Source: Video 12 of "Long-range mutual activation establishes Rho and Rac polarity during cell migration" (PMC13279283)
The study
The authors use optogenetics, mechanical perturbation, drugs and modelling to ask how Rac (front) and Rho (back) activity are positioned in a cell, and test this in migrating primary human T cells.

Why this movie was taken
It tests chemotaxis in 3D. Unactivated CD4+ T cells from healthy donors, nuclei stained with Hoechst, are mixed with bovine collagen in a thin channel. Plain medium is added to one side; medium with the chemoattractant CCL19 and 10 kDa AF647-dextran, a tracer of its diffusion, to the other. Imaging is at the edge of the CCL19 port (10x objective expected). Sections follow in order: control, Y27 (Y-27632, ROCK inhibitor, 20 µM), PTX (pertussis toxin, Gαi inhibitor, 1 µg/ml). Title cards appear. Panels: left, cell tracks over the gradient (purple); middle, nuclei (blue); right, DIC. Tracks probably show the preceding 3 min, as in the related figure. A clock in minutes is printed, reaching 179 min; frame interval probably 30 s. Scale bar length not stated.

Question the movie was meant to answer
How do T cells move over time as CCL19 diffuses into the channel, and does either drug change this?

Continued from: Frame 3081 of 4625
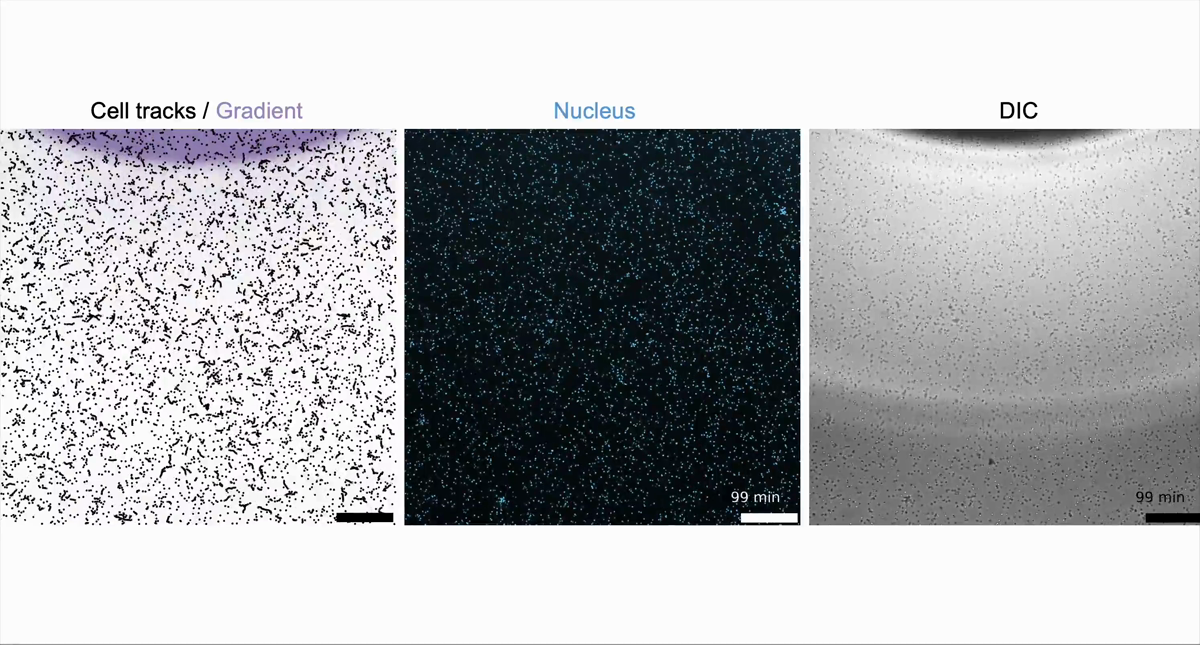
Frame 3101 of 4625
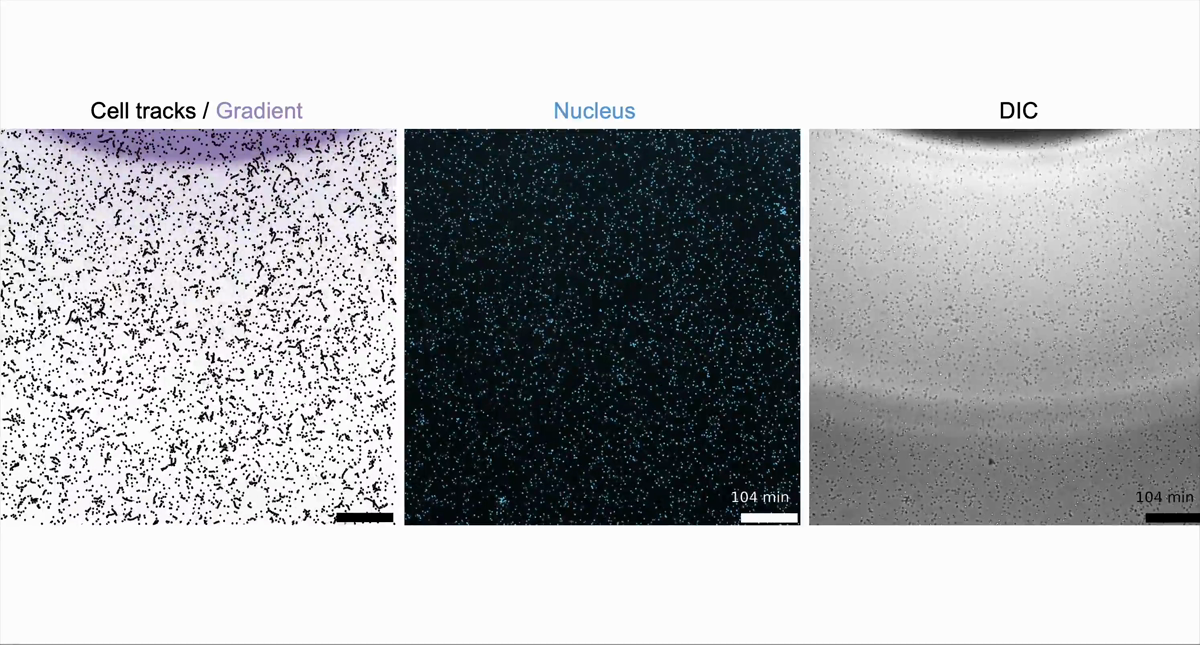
The pertussis toxin-treated T cells continue as before while the tracer spreads faintly further into the gel between 99 and 104 min: most rest and a minority crawl. Cells inside this dextran zone still show the same mixture of dots and short, variously bent streaks as cells far beyond it, with no band of longer paths and no preferred direction toward the port. (A stronger haze at 101 min is gone a minute or two later, too fast for diffusion, so it is not a chemokine pulse.)

In the other two gels, cells responded ahead of visible dextran, so many of these cells have probably already met dilute CCL19. Their unchanged movement adds modest support for blocked Gαi coupling: CCR7 may still bind chemokine without passing the signal on to Rac, while basal crawling continues without it. Five minutes is too short to exclude a slow or weak response.

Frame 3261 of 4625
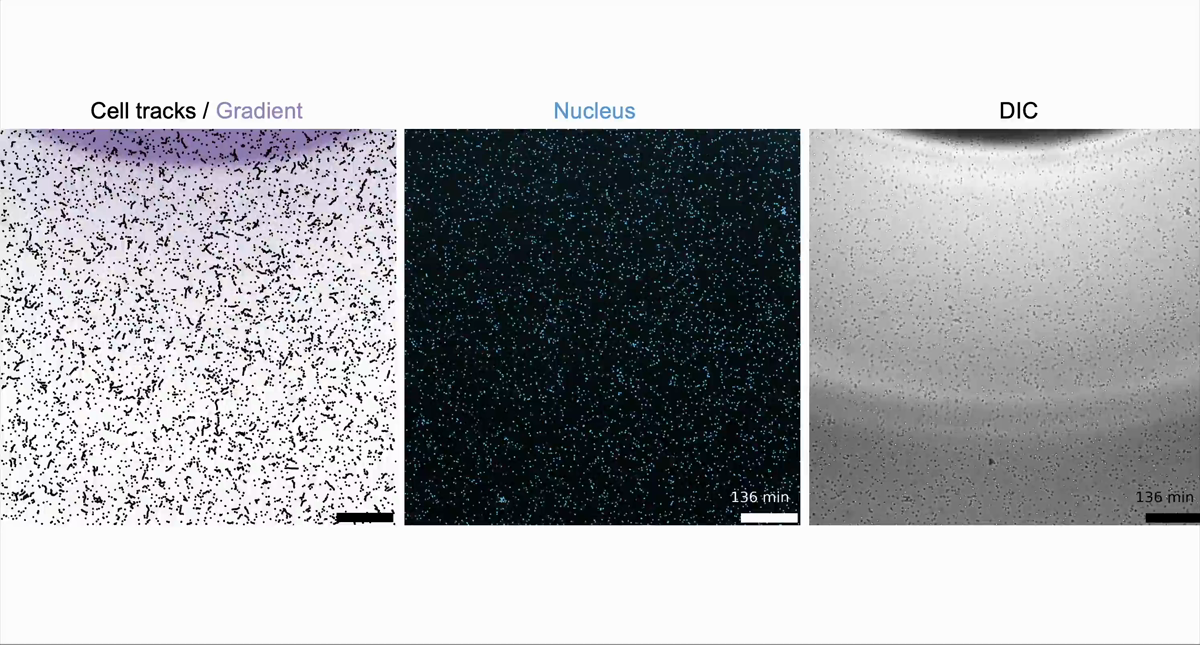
The pertussis toxin-treated T cells show no wave of recruitment by CCL19, even with another half hour of exposure. Between 104 and 136 min the dextran extends further into the nearer half of the gel, yet no band of longer tracks moves outward with or ahead of it. Dots and short, bent streaks still mix across the field, steps toward and away from the port are about equally common, and nuclei do not gather there. This makes a merely slow response less likely and strengthens the case that Gαi links CCL19 to both recruitment and steering.

Basal crawling is now at its highest, about half again its starting level, and this holds near the port and far from it alike. A rise shared by the whole field fits slow recovery after embedding or stimulation by the toxin's binding subunit better than a chemokine front, although a little residual CCL19 sensing cannot be excluded.

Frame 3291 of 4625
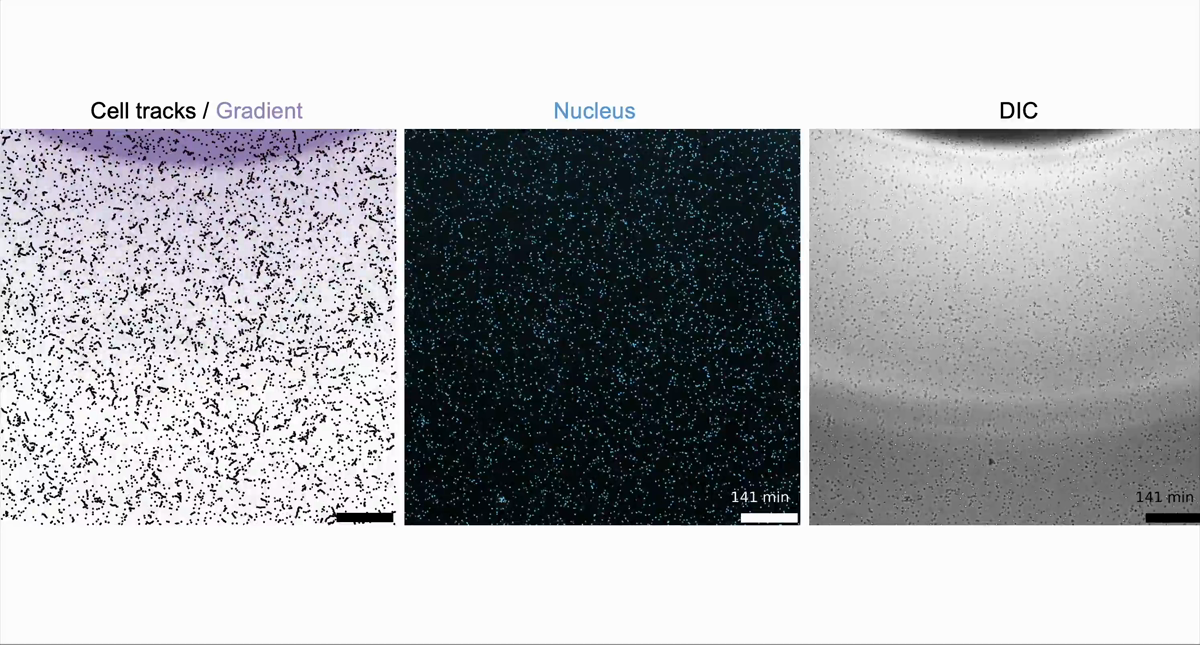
The pertussis toxin-treated T cells carry on in the same way from 136 to 141 min, with many resting cells, a minority of short, bent streaks turning over throughout the field, and no new zone of recruitment. The stronger dextran haze at 138–139 min has gone by 141 min, so it is probably background flicker, not a chemokine pulse, and the cells' unchanged movement is no test of a CCL19 rise.

A few neighbouring streaks at mid-field lie across the gradient at 141 min, but the moving cells there show no consistent alignment over these minutes, so this is probably chance and not cells following each other or a collagen bundle.

Tracks near the port are about as long as those farther out, and the steps still show no preference for the port. Persistent basal crawling without recruitment remains consistent with a motility drive that does not need Gαi.

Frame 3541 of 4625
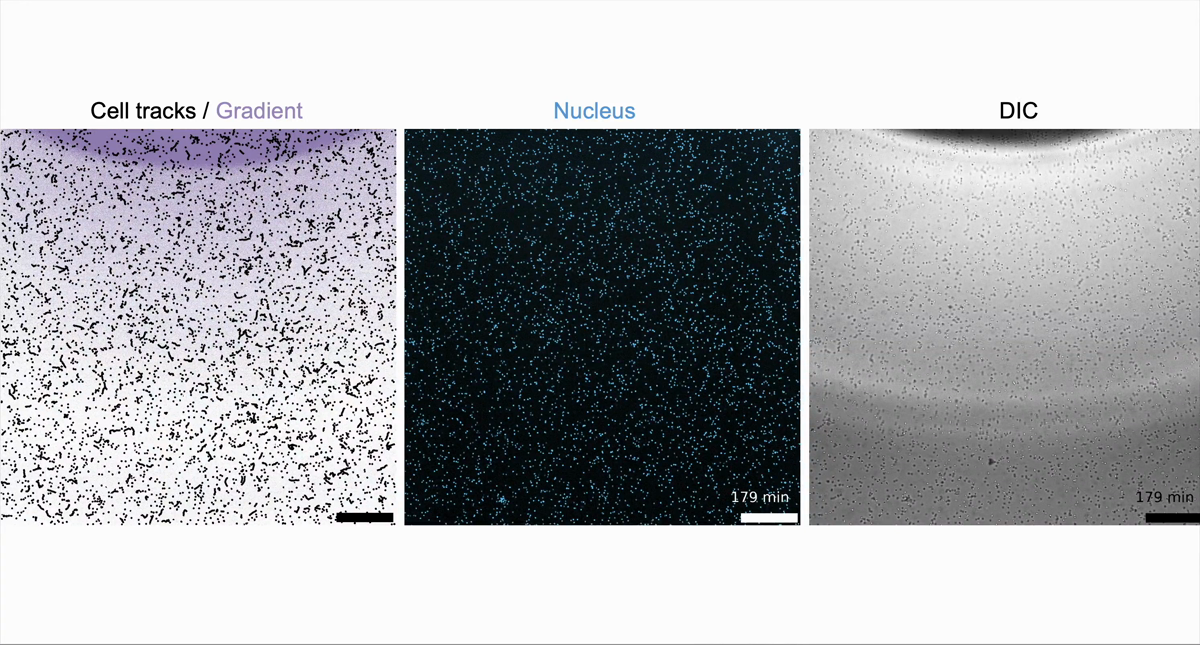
The pertussis toxin-treated T cells reach the end of the recording with a minority still crawling and no wave of recruitment, even though dextran now reaches about mid-field. From 141 to 179 min, dots and short, bent streaks keep mixing across the gel, with no preference for the port and no nuclear build-up there. The clock then holds at 179 min, so the final unchanged tracks are not cells stopping.

Dextran spreads more slowly here than in the control, but by the end it matches the control's level of roughly 100 min, when control cells were crawling well past mid-field. Slow CCL19 delivery is therefore a weak explanation. The contrast suggests that recruitment and steering need Gαi but not full ROCK activity, while basal crawling needs neither CCL19 nor Gαi. A small Gαi-independent response could still hide within that basal movement.

Movement eases slightly by the end, most near the port, from about one and a half times to a little over its starting level.

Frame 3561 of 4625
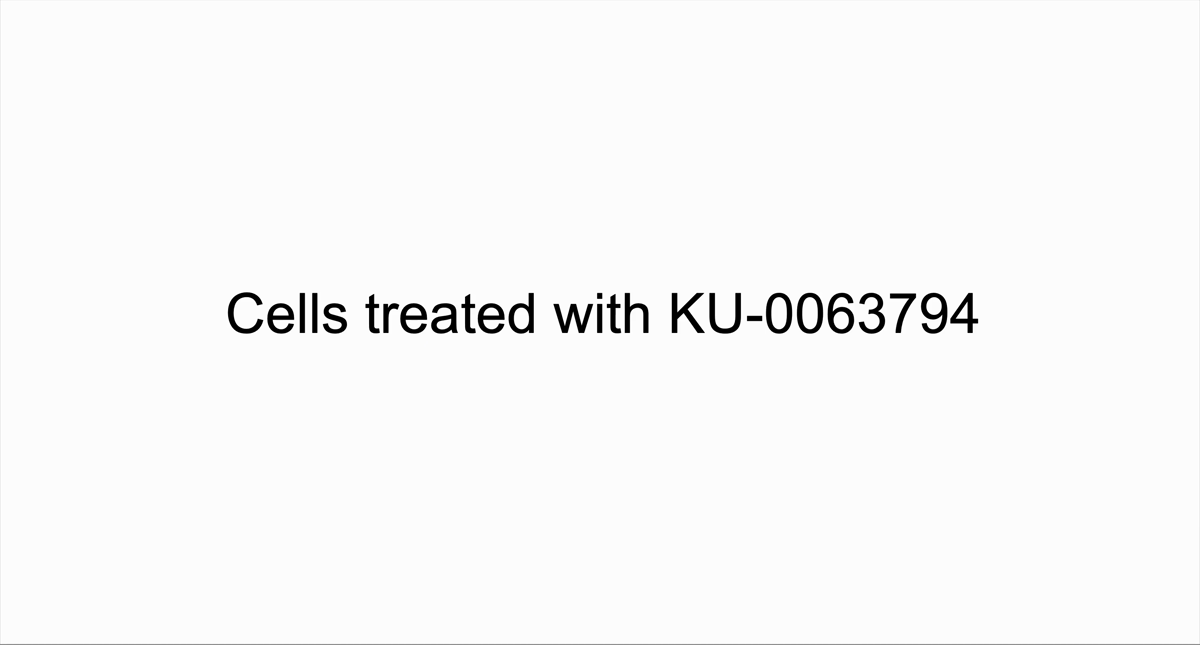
A fourth group of T cells, absent from the stated section list, is to meet CCL19 with mTOR inhibited: the title card names KU-0063794, which blocks mTOR kinase in both mTORC1 and mTORC2. The pertussis toxin-treated cells only hold at 179 min before the card, so nothing new is learned about them.

mTORC2 is the more likely target of interest. In neutrophils and Dictyostelium it helps organise polarity and chemotaxis, partly through Akt and related kinases, and in neutrophils it links mechanical stretch to actin and myosin control. It could therefore help coordinate Rac at the front with Rho at the back, downstream of CCR7 and Gαi. mTORC1 loss, through changed protein synthesis or metabolism, could contribute over three hours.

No cells are visible yet. An outward wave with shorter or more bent paths would suggest that sensing survives while polarity suffers; no wave would suggest mTOR is needed to start or sustain crawling.

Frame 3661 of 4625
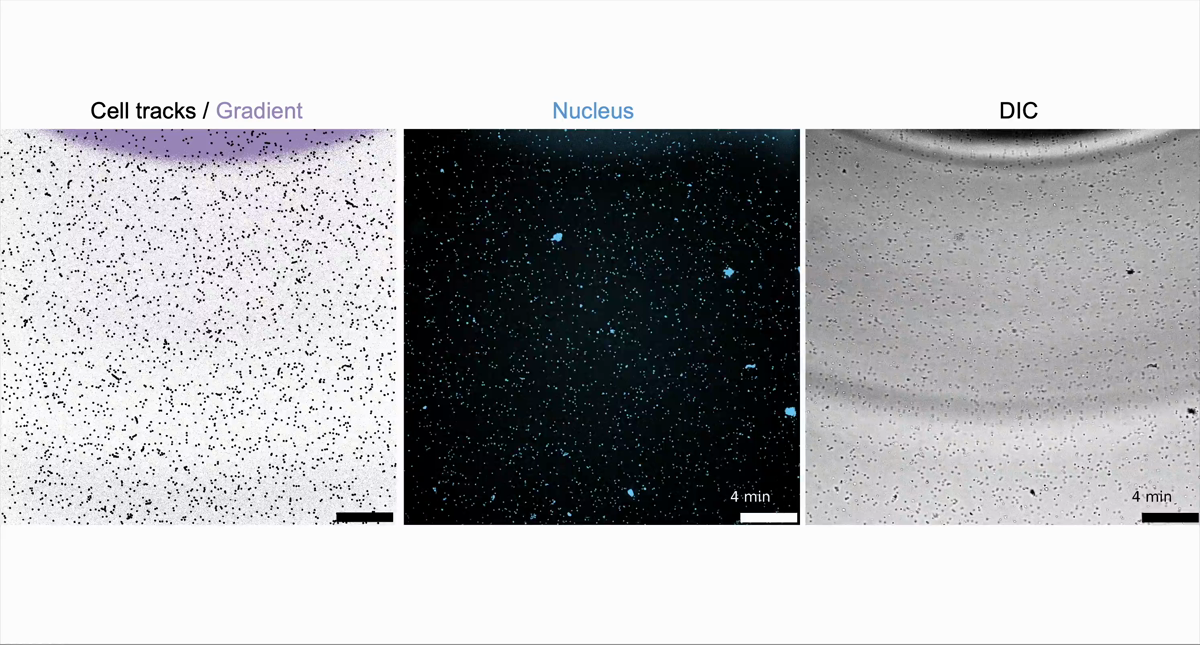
The mTOR-inhibited T cells begin almost at rest: at 4 min nearly every track is still a dot, with only a few very short streaks or touching dots, and dextran is sharply concentrated in the port. KU-0063794 has therefore not set many cells crawling by itself. The lack of a CCL19 response is not yet informative, because control and Y-27632 cells were also mostly still at this stage, presumably before much CCL19 had reached CCR7.

Nuclei are spread fairly evenly through the gel with no build-up at the port, giving the starting distribution; the few large, bright nuclear masses are probably clumped or dying cells.

The scattered basal crawlers seen at this minute in the control and pertussis toxin gels are scarcer here, as they were with Y-27632. Basal wandering may therefore depend on mTOR and ROCK activity more than on Gαi, although preparations could differ and one gel per condition cannot settle this. The quiet start also means that an outward wave, if mTOR-inhibited cells can still mount one, should be easy to see here.

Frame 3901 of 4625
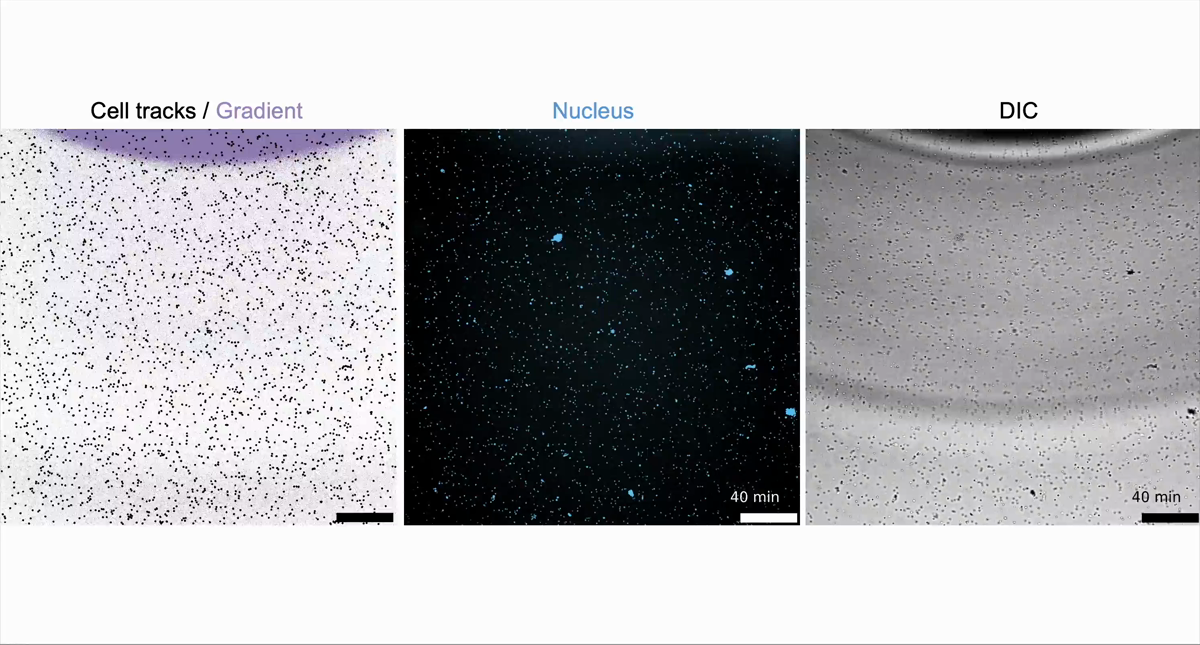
The mTOR-inhibited T cells stay at rest through 40 min, with no sign yet of recruitment by CCL19. Nearly every track remains a dot, even beside the port, and the few short streaks seen in the first minutes have become rarer, so those were probably settling cells or touching neighbours rather than early crawling. The cells hold their places in DIC and nuclear clumps stay put, so the gel is stable.

Control cells near the port were moving by 31 min, so this onset is later. That could mean mTORC2 helps CCR7 and Gαi signalling break symmetry and start Rac-driven protrusion. It is not yet good evidence, however: Y-27632 cells were also still at 43 min and then mounted a wave. Dextran remains concentrated in the port, and the weak, uneven haze over the gel looks more like background than a spreading front, so CCL19 may simply not have arrived. The next half hour or more should be more telling.

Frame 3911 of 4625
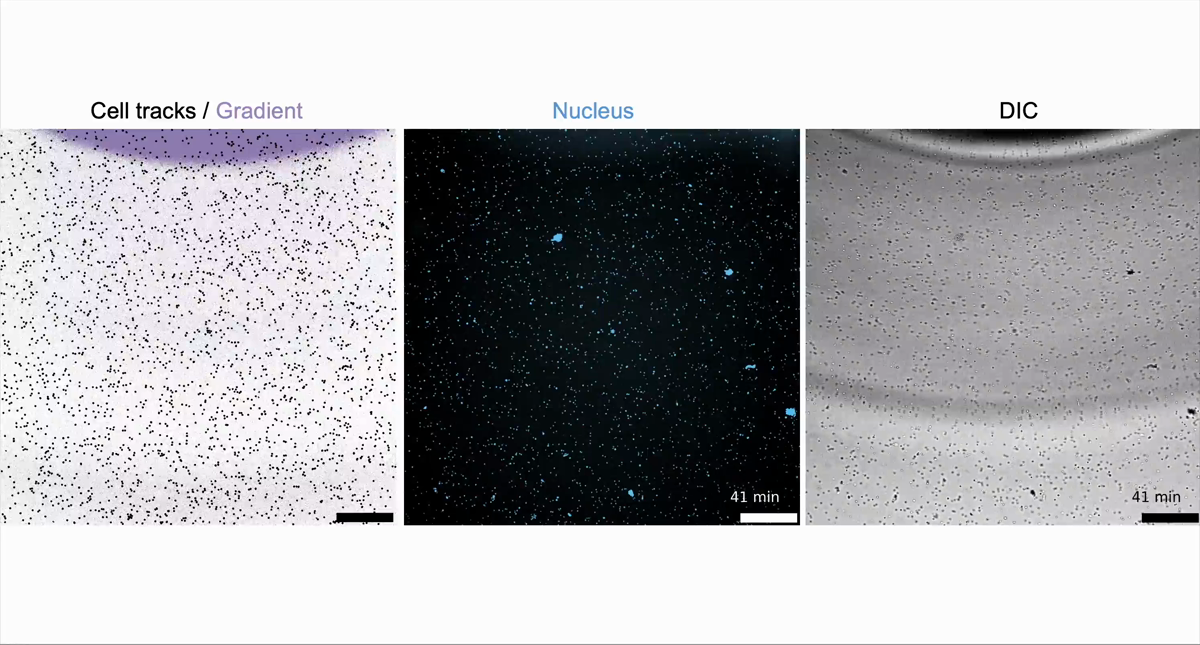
The mTOR-inhibited T cells remain at rest from 40 to 41 min: tracks are still dots throughout the gel, including beside the CCL19 port, and dextran has not visibly advanced. At least two of the few dark marks that could pass for streaks, one near mid-field and one farther to the side, coincide with stationary nuclear clumps, so they are probably several touching nuclei tracked together and not crawling cells. That makes the remaining basal motility lower than the streaks alone would suggest.

One more minute cannot separate a block in starting Rac-driven protrusion from late arrival of CCL19. The cells are still within the quiet period that Y-27632-treated cells showed before their wave, so mTOR's role in recruitment stays open.

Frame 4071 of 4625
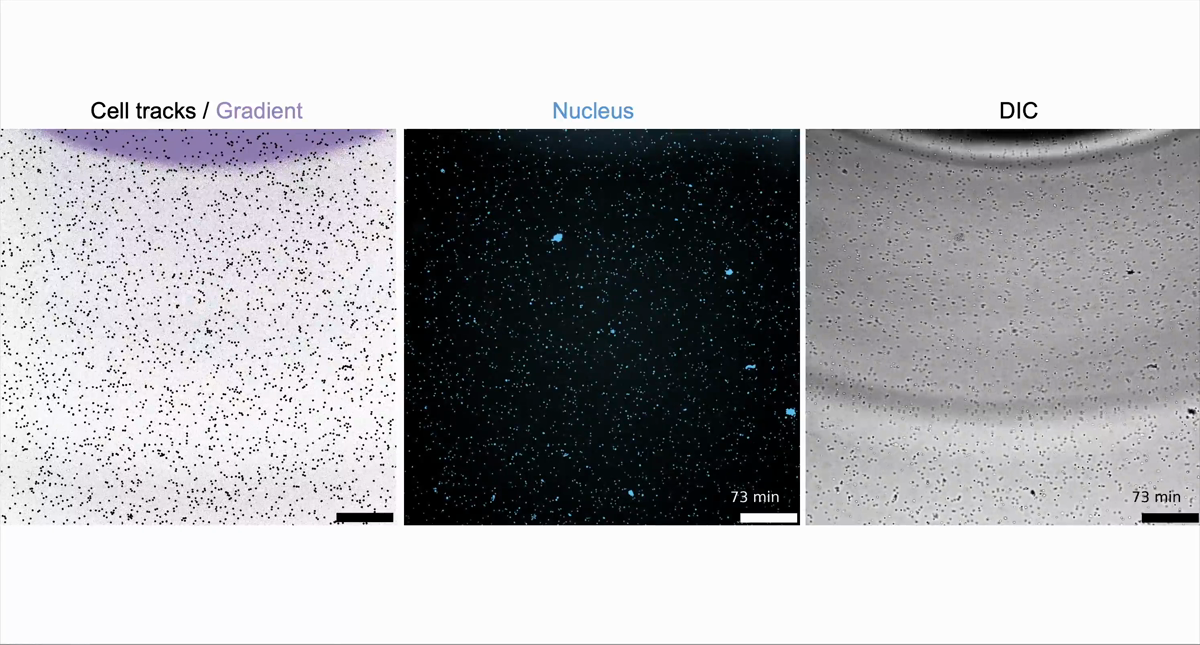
The mTOR-inhibited T cells still do not crawl at 73 min, later than either earlier wave began: control cells near the port were moving by 31 min and ROCK-inhibited cells by about 60 min. Tracks remain dots even inside and beside the CCL19 port, and recognisable groups of cells keep the same arrangement from 41 to 73 min. Most cells are therefore staying put, not creeping too slowly for short tracks to show.

Dextran is now entering the nearer gel: beyond a steady background, the signal rises gradually from about 50 min, most next to the port and hardly at all farther out. At this stage of delivery the control and ROCK-inhibited cells beside the port were already moving, so late CCL19 arrival is a weak explanation. This favours a need for mTOR in starting movement. Loss of mTORC2 could prevent CCR7 and Gαi signals from organising a stable front; mTORC1 loss, poor cell health or off-target effects could also immobilise cells. A delayed wave remains possible.

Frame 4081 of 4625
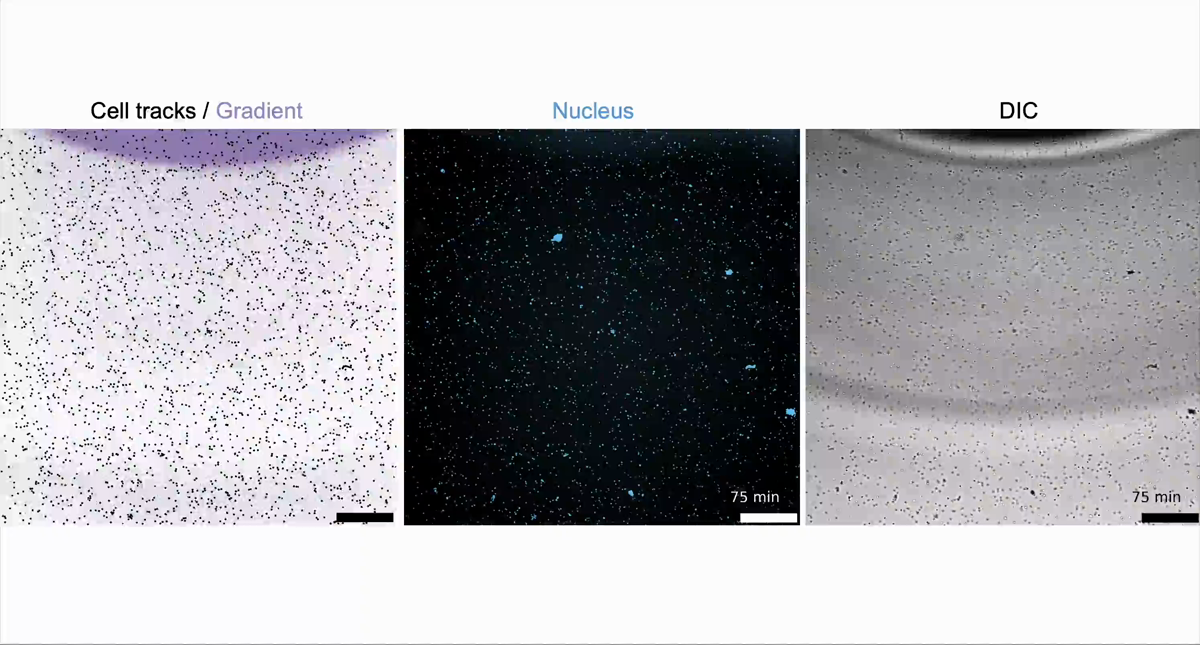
The mTOR-inhibited T cells remain at rest from 73 to 75 min: tracks are still dots both at the CCL19 port and deep in the gel, and recognisable groups of cells keep their arrangement. The haze over the gel strengthens slightly within these two minutes. Its patchy part at the far end is probably compression, but the part that lasts is greatest next to the port and fades with distance, as dextran diffusing inward should.

Two minutes add little by themselves, but the cells beside the port are now sitting in rising dextran without responding, and those within the dextran-rich port have probably had chemokine throughout. Both favour a need for mTOR, or poor cell health, over missing signal. Cells deep in the gel may still not have met CCL19.

